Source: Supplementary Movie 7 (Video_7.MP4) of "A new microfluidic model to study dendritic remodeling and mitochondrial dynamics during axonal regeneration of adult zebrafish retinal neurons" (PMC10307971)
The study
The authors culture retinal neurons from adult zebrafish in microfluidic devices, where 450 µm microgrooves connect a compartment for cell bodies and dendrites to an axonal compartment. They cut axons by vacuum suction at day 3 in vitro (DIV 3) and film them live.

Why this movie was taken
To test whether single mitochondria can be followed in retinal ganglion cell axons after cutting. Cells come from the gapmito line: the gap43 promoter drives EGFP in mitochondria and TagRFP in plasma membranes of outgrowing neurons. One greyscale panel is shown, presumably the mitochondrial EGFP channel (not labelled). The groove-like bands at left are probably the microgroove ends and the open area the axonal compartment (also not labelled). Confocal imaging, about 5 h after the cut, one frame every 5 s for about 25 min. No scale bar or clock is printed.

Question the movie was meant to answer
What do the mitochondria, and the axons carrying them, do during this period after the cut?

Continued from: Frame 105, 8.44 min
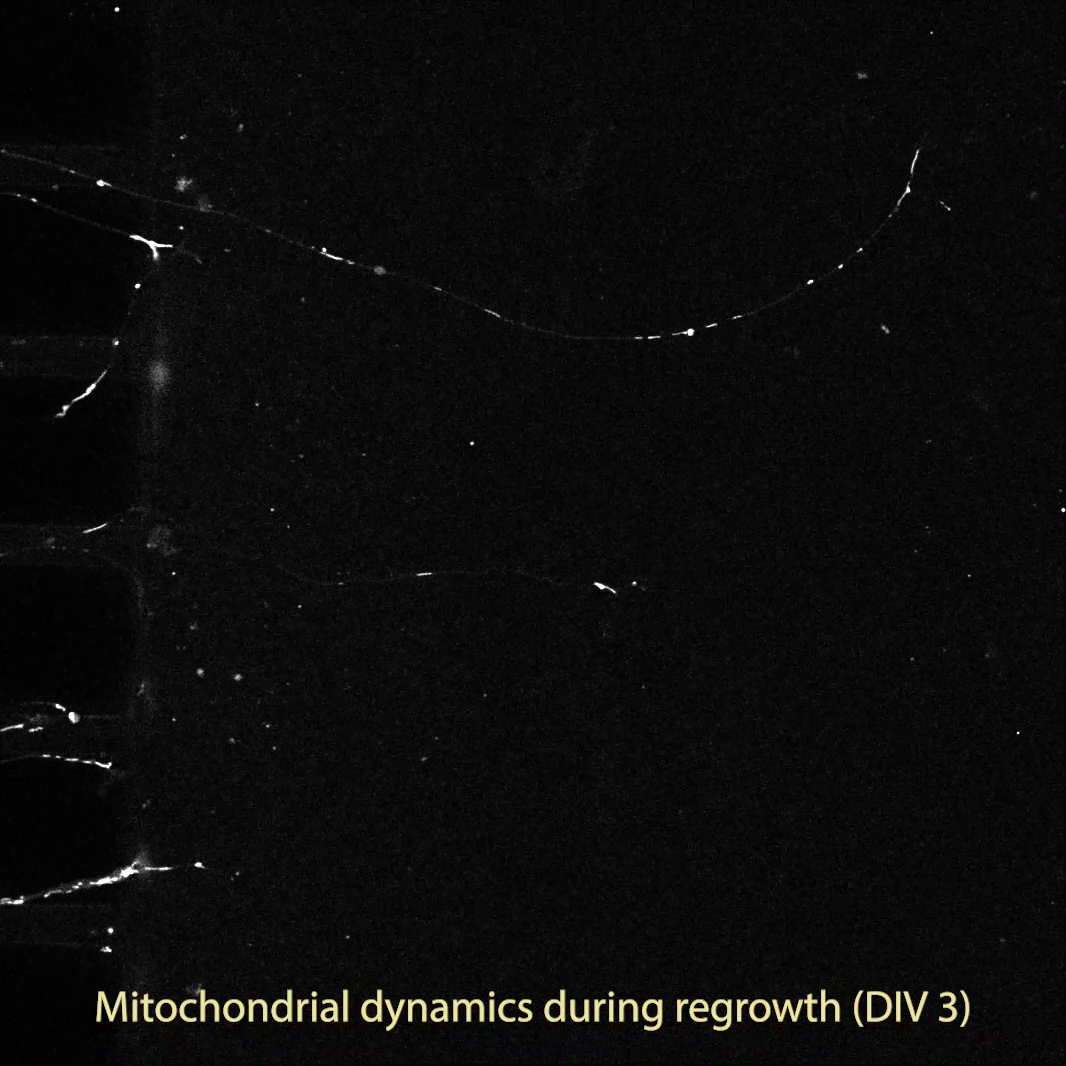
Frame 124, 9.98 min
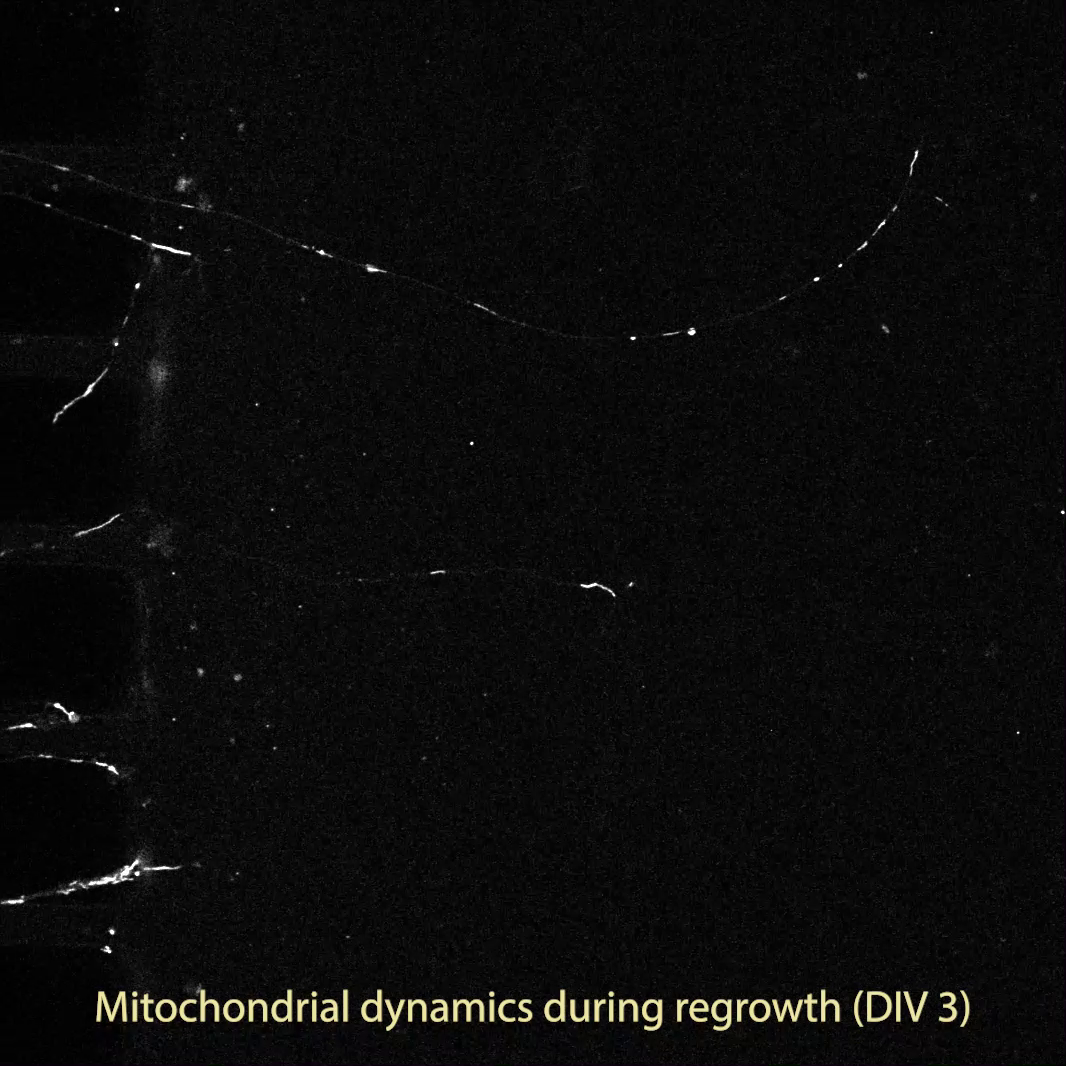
These axons keep reassigning mitochondria, and transport direction now looks changeable rather than fixed. In the second axon's groove, the elongated homeward mitochondrion meets an outbound one at about 8.9 min. They become a single longer body that runs back out to the groove mouth, slowing as it arrives, while nothing of that size continues inward. The homeward organelle has therefore probably been turned around, with kinesin prevailing; contact, overlap or fusion would look alike. The central rod also shifts slightly outward and stops, so the earlier emptying of this shaft was only a phase. The chain near its end lengthens and begins to bend toward the faint side process.

In the bent axon, a long mitochondrion at the corner straightens and slides into the side process, whose faint tip keeps running ahead of it, so this branch is probably growing. In its other arm, a small mitochondrion leaves the distal cluster and moves homeward past a stationary dot at about 9.8 min. The short axon beside the bundle also advances.

In the long axon, a bright docked mitochondrion leaves homeward and exits the view while a smaller piece moves outward. Rods reach a dim stationary spot, probably a docking site or swelling. The dot near the fork is gone and rods lie farther back, suggesting retrograde redistribution.

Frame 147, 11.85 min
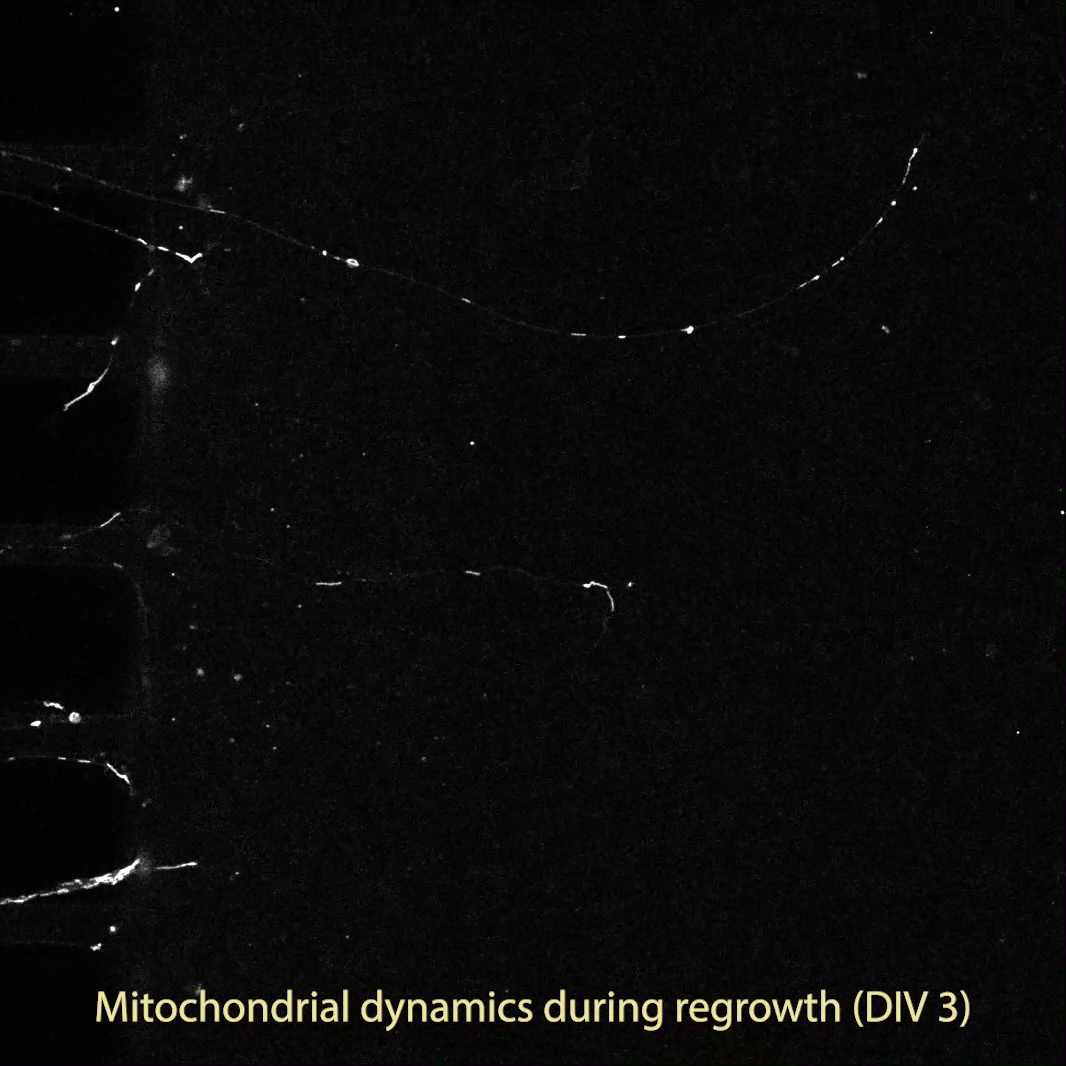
The second axon's long outbound body now comes apart under opposing transport. It rounds the groove mouth, nearly stops between about 10.6 and 10.9 min, and by about 11.0 min is two shorter mitochondria: one runs steadily down the shaft, while the other lingers at the mouth and slips back into the groove. Their combined length roughly matches the original. Because this body formed when a homeward mitochondrion met an outbound one, separation of the same two, one drawn by kinesin and the other by dynein, explains this at least as well as division.

The central rod creeps outward, so this axon is being resupplied. At its end, the chain bends sharply into the faint side process, with faint signal beyond, so mitochondria are filling that branch.

In the bent axon, the corner mitochondrion enters the side process and kinks there, while the distal cluster shifts slightly back. The short axon beside the bundle pushes forward to its groove mouth, which looks like growth. In the long axon, a mitochondrion compacts into a ring-like shape, perhaps a fold, and a rod in the side arm returns toward the shaft. The bundle's process refills with an elongated mitochondrion without clearly lengthening.

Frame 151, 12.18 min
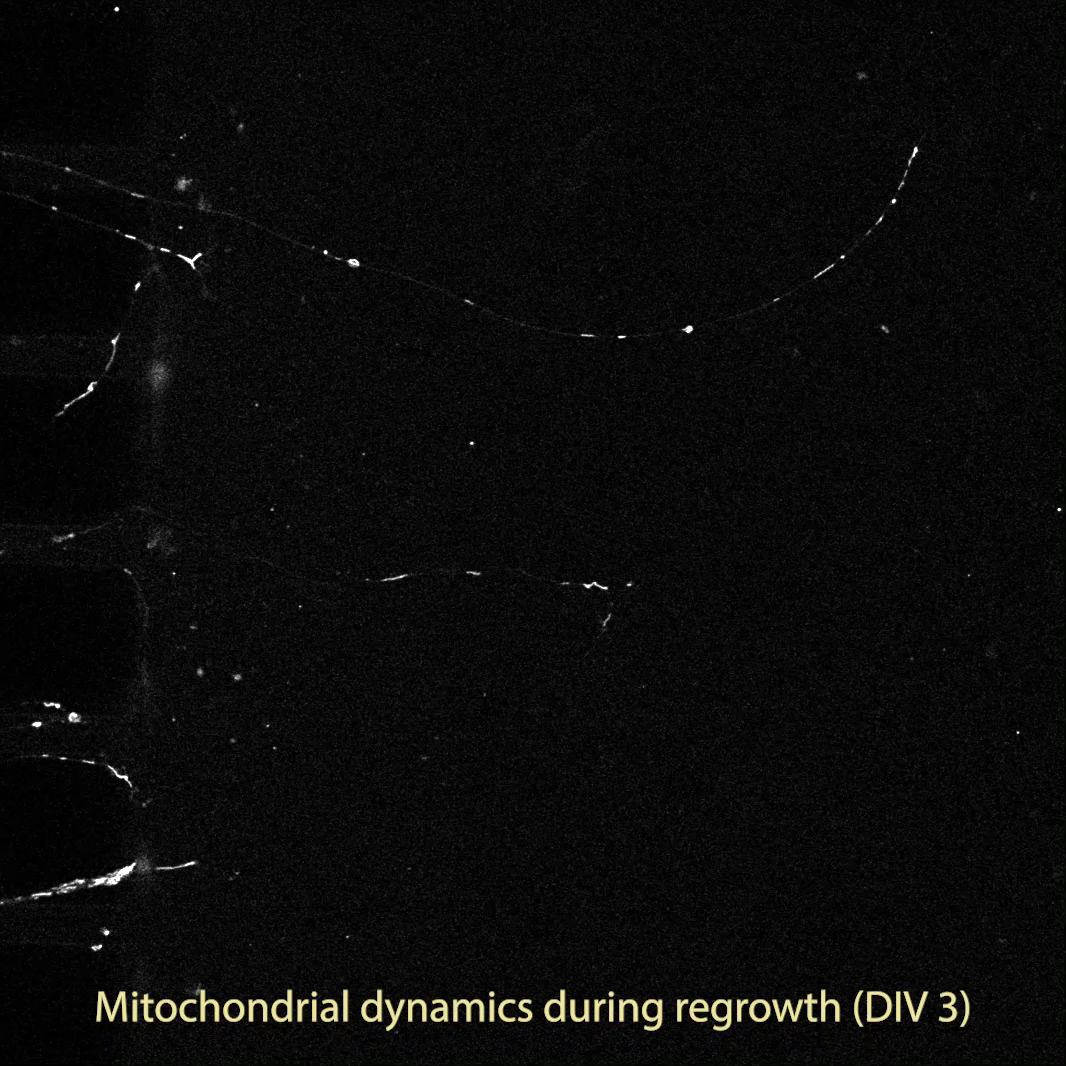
Opposite-direction transport continues after the second axon's two mitochondria separated at the groove mouth, as expected if kinesin drives one and dynein the other; it does not tell division from separation. The outbound one runs steadily toward the central rod, covering more than two of its own lengths in 20 s, while the other moves deeper into the groove. The central rod barely shifts.

At this axon's end, the bent chain parts: one piece stays along the shaft, while a smaller one moves farther into the turned process, leaving the bend empty. Division or separation of touching mitochondria could explain this. With a dot still ahead of the shaft, a fork now looks more likely than a simple turn.

In the bent axon, the corner signal becomes Y-shaped, again favouring a branch point. In the long axon, a rod runs homeward into the groove, probably by dynein, and the dot in the side arm appears to rejoin the shaft, leaving that arm without visible mitochondria. Twenty seconds is too short to show lengthening.

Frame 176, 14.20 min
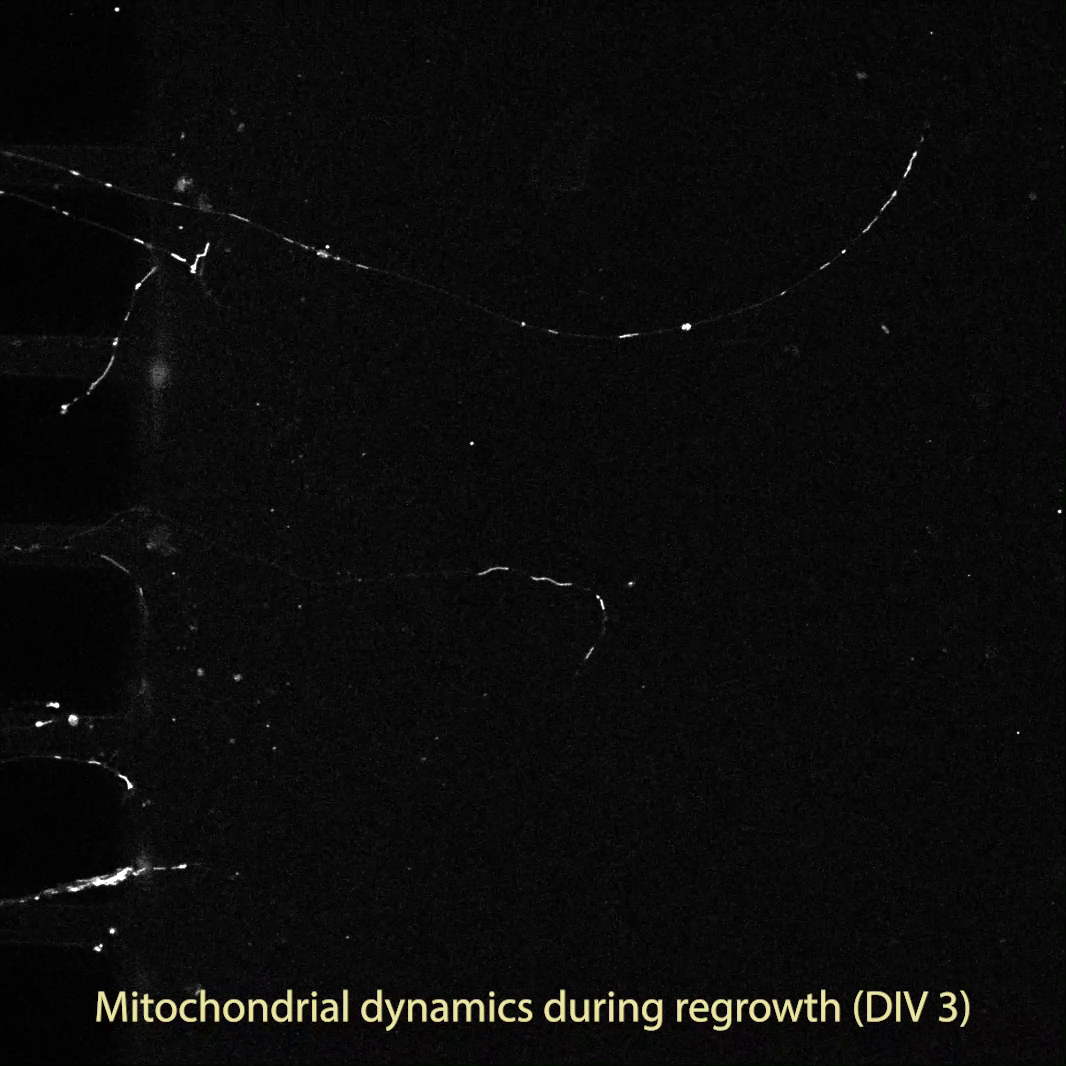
Outward transport is now restocking the axons. A long mitochondrion enters the long axon from its groove at about 12.4 min, passes the mouth at about 13.3 min, then nearly stops from about 13.8 min, consistent with kinesin giving way to a pause. Ahead of it, the ring-like mitochondrion opens: its main body creeps back to a stationary dot while a thin rod runs outward, so unfolding followed by division is possible, though another rod passing through would look similar.

In the second axon, the outbound mitochondrion reaches the central rod at about 12.4 min and stays against it. The piece left along the shaft near the end then runs homeward, probably on dynein, and joins them at about 13.3 min, before the group parts again. Smaller mitochondria left near the bend move into the turned process, where faint signal keeps extending ahead of the organelles, so growth is likely as well as filling. The dot ahead stays isolated.

In the bent axon, the limb to the neighbouring groove joins before the corner, placing that branch point there. A long mitochondrion leaves the distal cluster in this limb and moves back toward the branch point by about 13 min. Along the chamber wall, an elongated mitochondrion returns toward its groove, probably by dynein.

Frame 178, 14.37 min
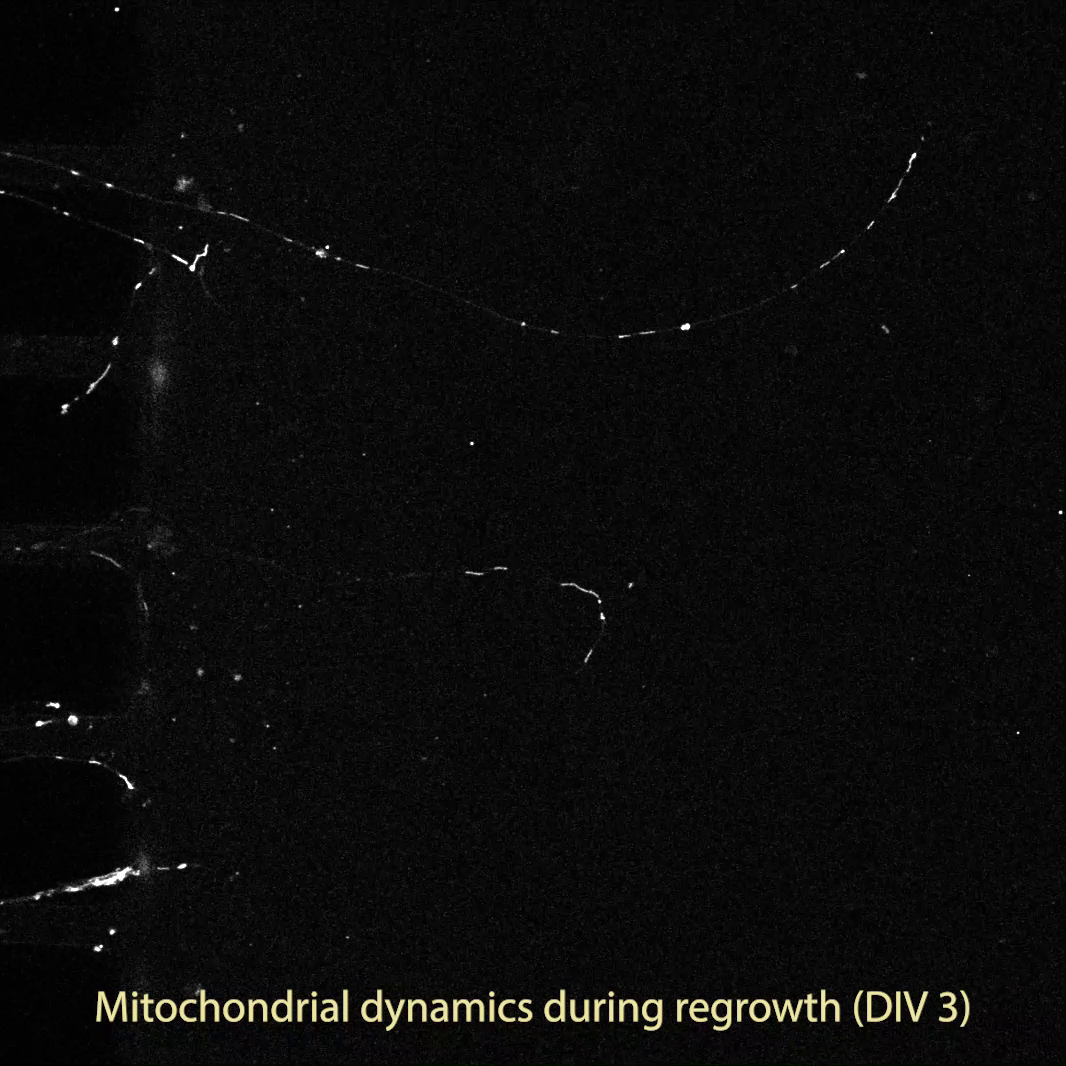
The second axon's gathered mitochondria now part. Three came together, the outbound one, the central rod and the one that returned from the end, and three now lie apart as a gap opens along the inner body. That count fits touching or sliding past one another better than lasting fusion. The outer one runs steadily outward, covering most of its own length in 10 s, and enters the bend, probably on kinesin. It may be the piece from the end reversing again or the incoming mitochondrion passing through; the overlap hides which. The inner body begins to separate as its groove-side part creeps homeward. Signal in the turned process reaches no farther over these 10 s.

Along the chamber wall, an elongated mitochondrion continues into its groove while a smaller one moves away from it, so that process too appears to carry traffic both ways. In the long axon, a thin rod extends outward from a stationary mitochondrion toward the bright docked body, by stretching or by another organelle emerging from behind it. Most other dots stay docked.

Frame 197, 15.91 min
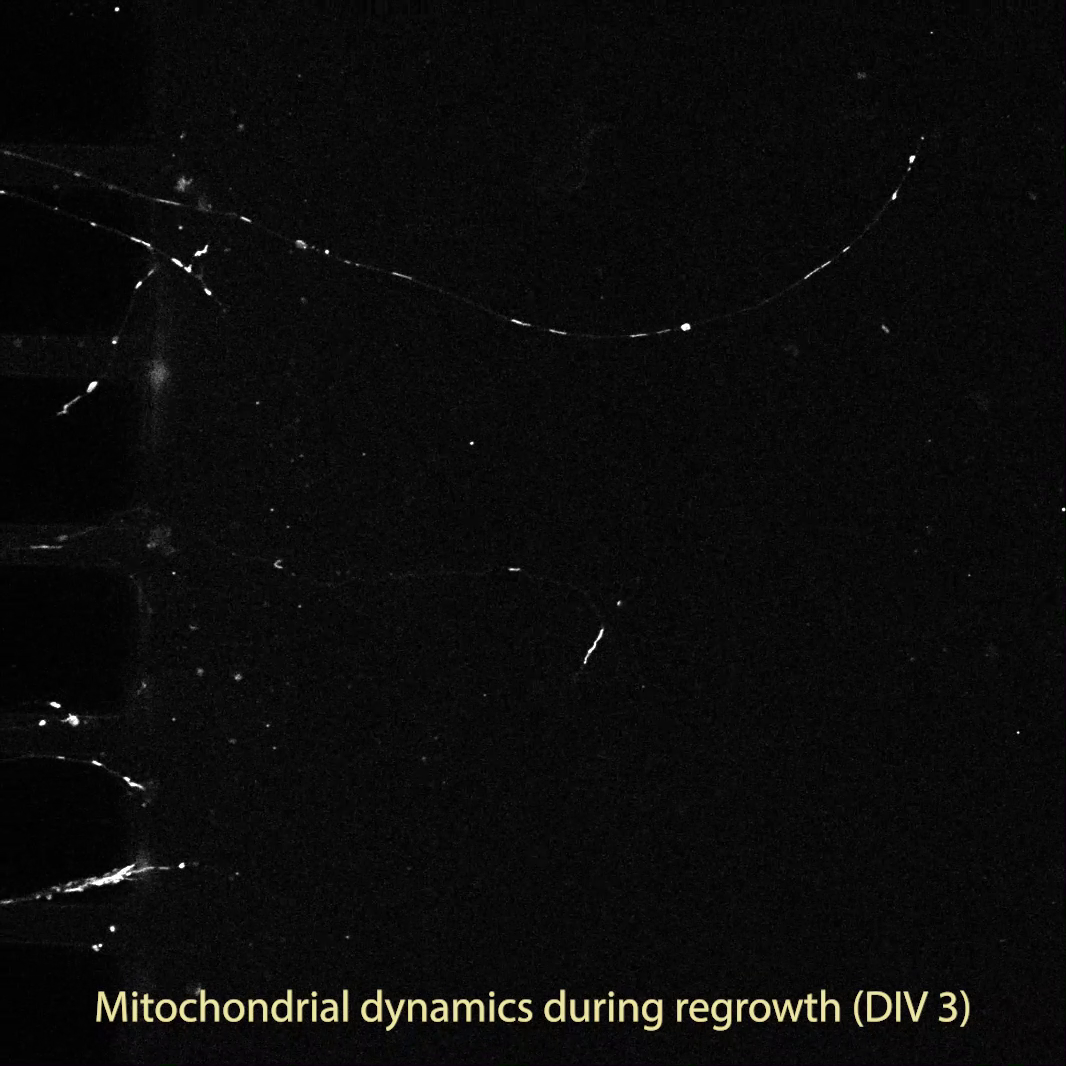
Opposing transport has now pulled apart the second axon's inner body. Its homeward half runs back fast until about 15.1 min, then slows and curls into a hook at about 15.8 min, probably as dynein traction weakens or the shaft resists it, while the other half stays docked. Separation of abutting mitochondria fits best, though division is possible. The outer mitochondrion rounds the bend by 15.1 min and joins the one ahead in the turned process, and the packed chain slides on slowly. Faint signal runs ahead of it and also creeps outward, so this branch is probably growing as it fills. The once isolated dot slides toward the bend, so a fork regains support.

In the bent axon, a mitochondrion enters another limb from the corner at about 14.6 min and then advances more slowly. A faint process was already visible there, favouring filling at least in part, though its far end extends too. The short axon beside the bundle also moves forward.

In the long axon, a rod runs steadily outward past stationary dots to the next docking site, probably on kinesin, with another following. The formerly ring-like body meanwhile creeps homeward away from its docked dot.

